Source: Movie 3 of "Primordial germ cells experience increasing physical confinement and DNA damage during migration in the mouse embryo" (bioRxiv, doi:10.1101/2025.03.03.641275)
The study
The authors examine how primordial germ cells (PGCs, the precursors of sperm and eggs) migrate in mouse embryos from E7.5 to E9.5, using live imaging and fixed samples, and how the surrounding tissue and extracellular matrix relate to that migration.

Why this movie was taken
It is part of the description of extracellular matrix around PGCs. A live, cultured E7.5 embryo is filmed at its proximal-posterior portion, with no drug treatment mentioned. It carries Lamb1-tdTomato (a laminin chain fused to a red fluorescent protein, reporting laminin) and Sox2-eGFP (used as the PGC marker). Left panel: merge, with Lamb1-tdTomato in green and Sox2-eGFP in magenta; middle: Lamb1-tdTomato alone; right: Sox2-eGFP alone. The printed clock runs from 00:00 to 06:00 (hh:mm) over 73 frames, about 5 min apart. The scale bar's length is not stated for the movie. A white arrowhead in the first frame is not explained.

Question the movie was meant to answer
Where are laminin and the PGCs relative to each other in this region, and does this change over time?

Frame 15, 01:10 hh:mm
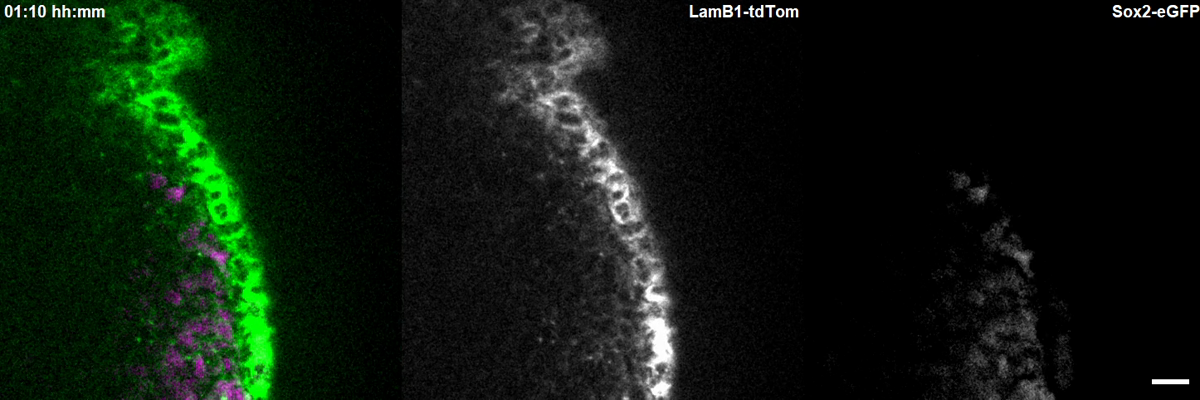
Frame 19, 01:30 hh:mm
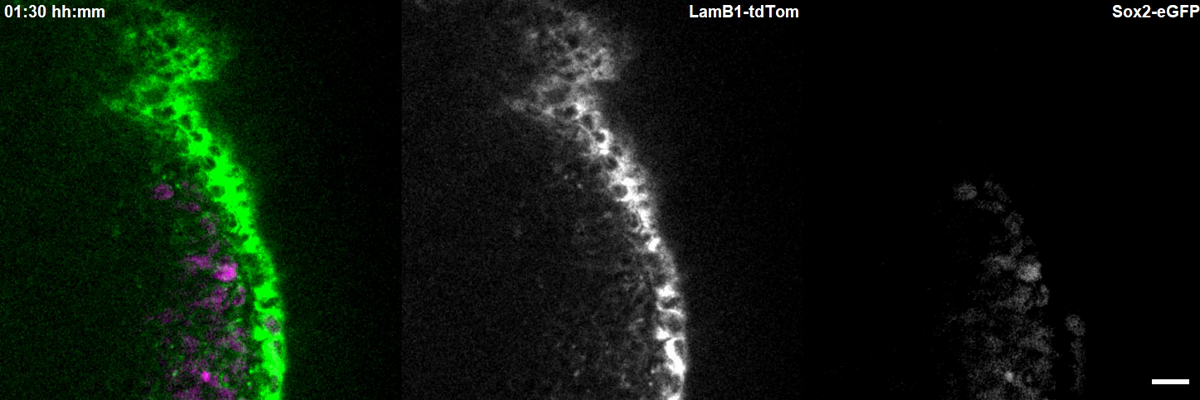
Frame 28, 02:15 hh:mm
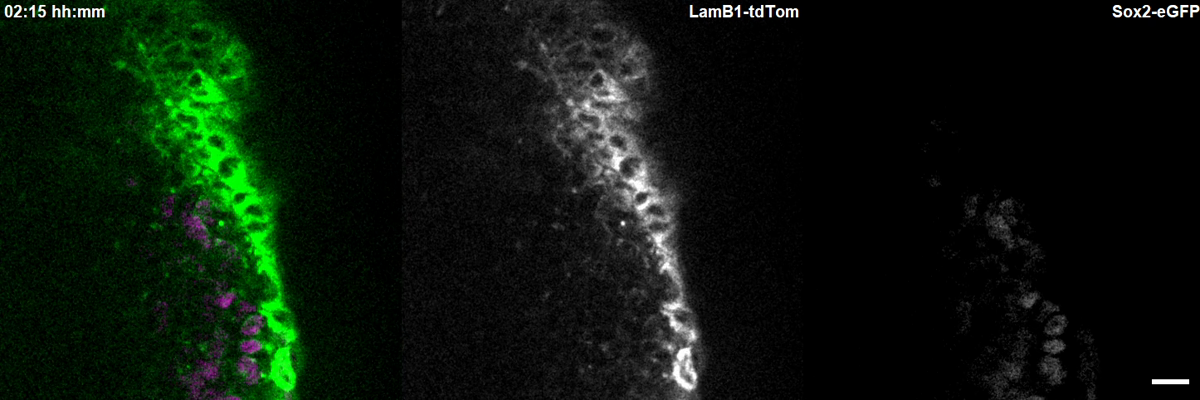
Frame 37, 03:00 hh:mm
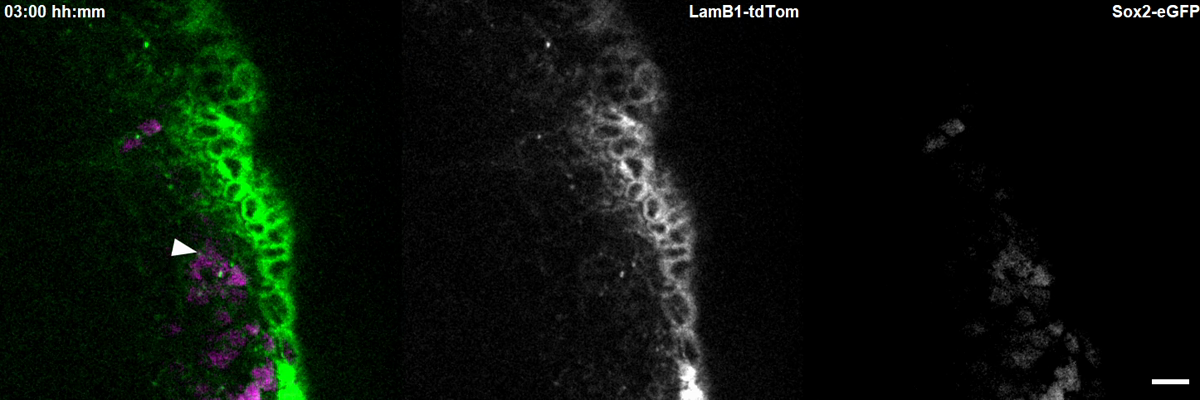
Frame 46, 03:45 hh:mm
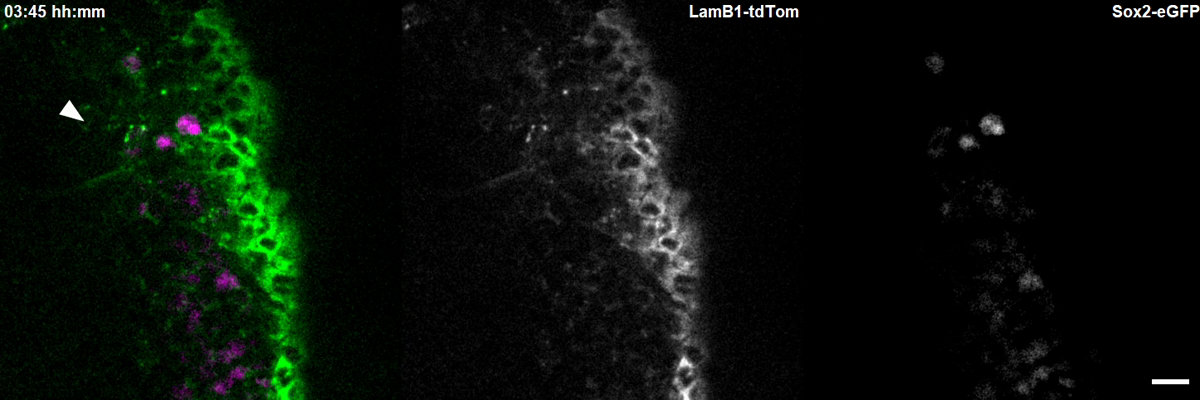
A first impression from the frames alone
A Lamb1-poor cell appears to become incorporated into the Lamb1-rich endoderm. Frames: from about 01:30 a large, dim, rounded area sits on the inner side of the endoderm, with only a thin Lamb1-rich strip outside it. It stays in register with its neighbours, and by 03:00-03:05 it is a full-width, thinly Lamb1-outlined member of the layer. The earlier notes do not describe it. Knowledge: epiblast-derived definitive endoderm cells intercalate into visceral endoderm at about this stage. Inference: low Lamb1 could mark a newly inserted cell that has not yet built up the visceral endoderm's laminin load. A changing section through a large vacuole or a mitotic cell could look similar.

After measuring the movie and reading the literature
Dim endoderm profile: insertion into layer not shown
In one filmed mouse embryo, one laminin-poor profile in the outer layer lacks its inner laminin outline for about 80-90 minutes and then shows it again, but the movie does not show a new cell entering the layer.

The decisive tests, a z-stack and a lineage, membrane or nuclear label, do not exist for this movie. What follows rests on 1 profile in 1 movie.

Seen: the outer endoderm of the E7.5 embryo is rich in Lamb1-tdTomato. Beside the Sox2-eGFP band, one stretch differs from about 01:25 to 03:10: a large dim profile under a thin Lamb1 strip, flanked by bright junctions, open towards the mesoderm and finally closed by a thin outline. The first reader saw this correctly. It is no splice or saturation effect and is smooth over 18 frames.

The proposed meaning was entry from the inner side. That predicts a thinning outer strip, parting flanks and no such profile beforehand. In the straightened layer the outer strip is 12.0 px in frames 11-14, 12.4 in 19-23, 11.0 in 29-35 and 12.0 in 36-39, with no trend over 18-39 (rho -0.04). From frame 19 the flank gap narrows from 38 to 22-34 px. Frames 11-14 already show an outlined dim profile in the same slot above the same junction. What changes is the inner Lamb1 outline: rim/centre 1.9-2.4 in 12-14, about 0.8-1.1 in 19-36, 1.5-2.2 in 37-39.

My reading, inferred and held at about 45%, is a layer member whose basal outline leaves and re-enters the displayed section as the tissue moves. Several results speak against it. The gap measure rises from 24-27 px at frames 10-14 to 43-44 at 16-17, so a swap or insertion in those ambiguous frames is not excluded. Profiles without an inner outline are uncommon: 11 of 106 other frame-instances, mostly isolated, whereas the slot's loss is sustained. The closing and loss at frames 36-41 are local, which a simple shift of the whole field would not give. I therefore leave about 20% for intercalation and about 15% for a true gap in basal laminin under a resident cell. Mitotic rounding may explain the last frames, but no daughters are seen.

No displayed GFP is in the slot while a dim GFP-positive layer profile nearby is detected, so a PGC is unlikely. Definitive endoderm need not carry GFP.

The paper does not discuss this event. Its Fig. S3 shows the E7.5 endoderm basement membrane to be discontinuous, and Fig. 3 shows PGCs in E7.5 endoderm. Intercalation into visceral endoderm is established with lineage reporters (PMC8277579, PMC5450328). What survives is one laminin-poor profile with a sustained missing basal outline, consistent with known patchiness or known intercalation. A low-Lamb1 signature of inserted cells is untested.

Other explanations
1. Intercalation of an epiblast-derived definitive endoderm cell, with the entry in frames 15-17 or out of plane: about 20%. FOR: stage, known process, dim Lamb1, inner outline missing for 80-90 min, unusual locally, gap widening at 14-18. AGAINST: from frame 18 the interior already lies directly under a strip of constant thickness and the gap does not widen; no lineage label.
2. True local gap in basal laminin under a resident cell, later closed: about 15%. FOR: sustained and local; the paper measures the most discontinuous endoderm basement membrane at E7.5. AGAINST: cannot be told from a section change without depth.
3. Mitotic rounding as the cause of frames 36-39: about 12%. FOR: rounds to 28-31 px rim to rim (about 19-21 um if the 37-px bar is 25 um, assumed from Fig. 2e) and is lost within 5-10 min; similar rings at 28-33 and 48-49. AGAINST: no daughters resolved, no chromatin marker; does not explain 18-35.
4. Vacuole or fluid space: about 6%. FOR: dark and rounded. Not testable here.
5. PGC or Sox2-high cell: about 2%. GFP is zero in the slot with a detectable GFP-positive layer profile nearby; black-level clipping limits this.

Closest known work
Nearest: PMC8277579 (opened, passages read). Same: Foxa2-high progenitors intercalate into the outer visceral endoderm layer of the mouse gastrula, live-imaged with lineage reporters. Differs: Lamb1 level of the inserted cells is not described in the passages read. What would be left as new is only a low-Lamb1 signature of such cells, which this movie does not establish.
PMC5450328 (opened, passages read): Hex-tdTomato definitive endoderm cells travel along the mesoderm wings before intercalating; no laminin reporter.
PMC2773778 (opened, passages read): Smad4 loss expands the basement membrane under the visceral endoderm; no single-cell insertion.
PMC2677989 (Kwon 2008): not in the open collection; known only from a citation in PMC5450328.
Source preprint Fig. S3: discontinuous E7.5 endoderm basement membrane in fixed tissue.

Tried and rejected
Line scans at hand-set centres: inner peaks often hit the search limit, so replaced by straightened strips; its landmark spacing (70 px falling to about 40) was not used, since peaks may switch identity. Threshold segmentation at frames 37-39 leaked into the mesoderm; replaced by radial rim distances, capped near 36-40 px. A whole-field plane jump at frames 36-41: rejected, other windows stay correlated. 'Open profiles are common in this layer': rejected, 11 of 106. A guessed PMC id opened an unrelated paper.

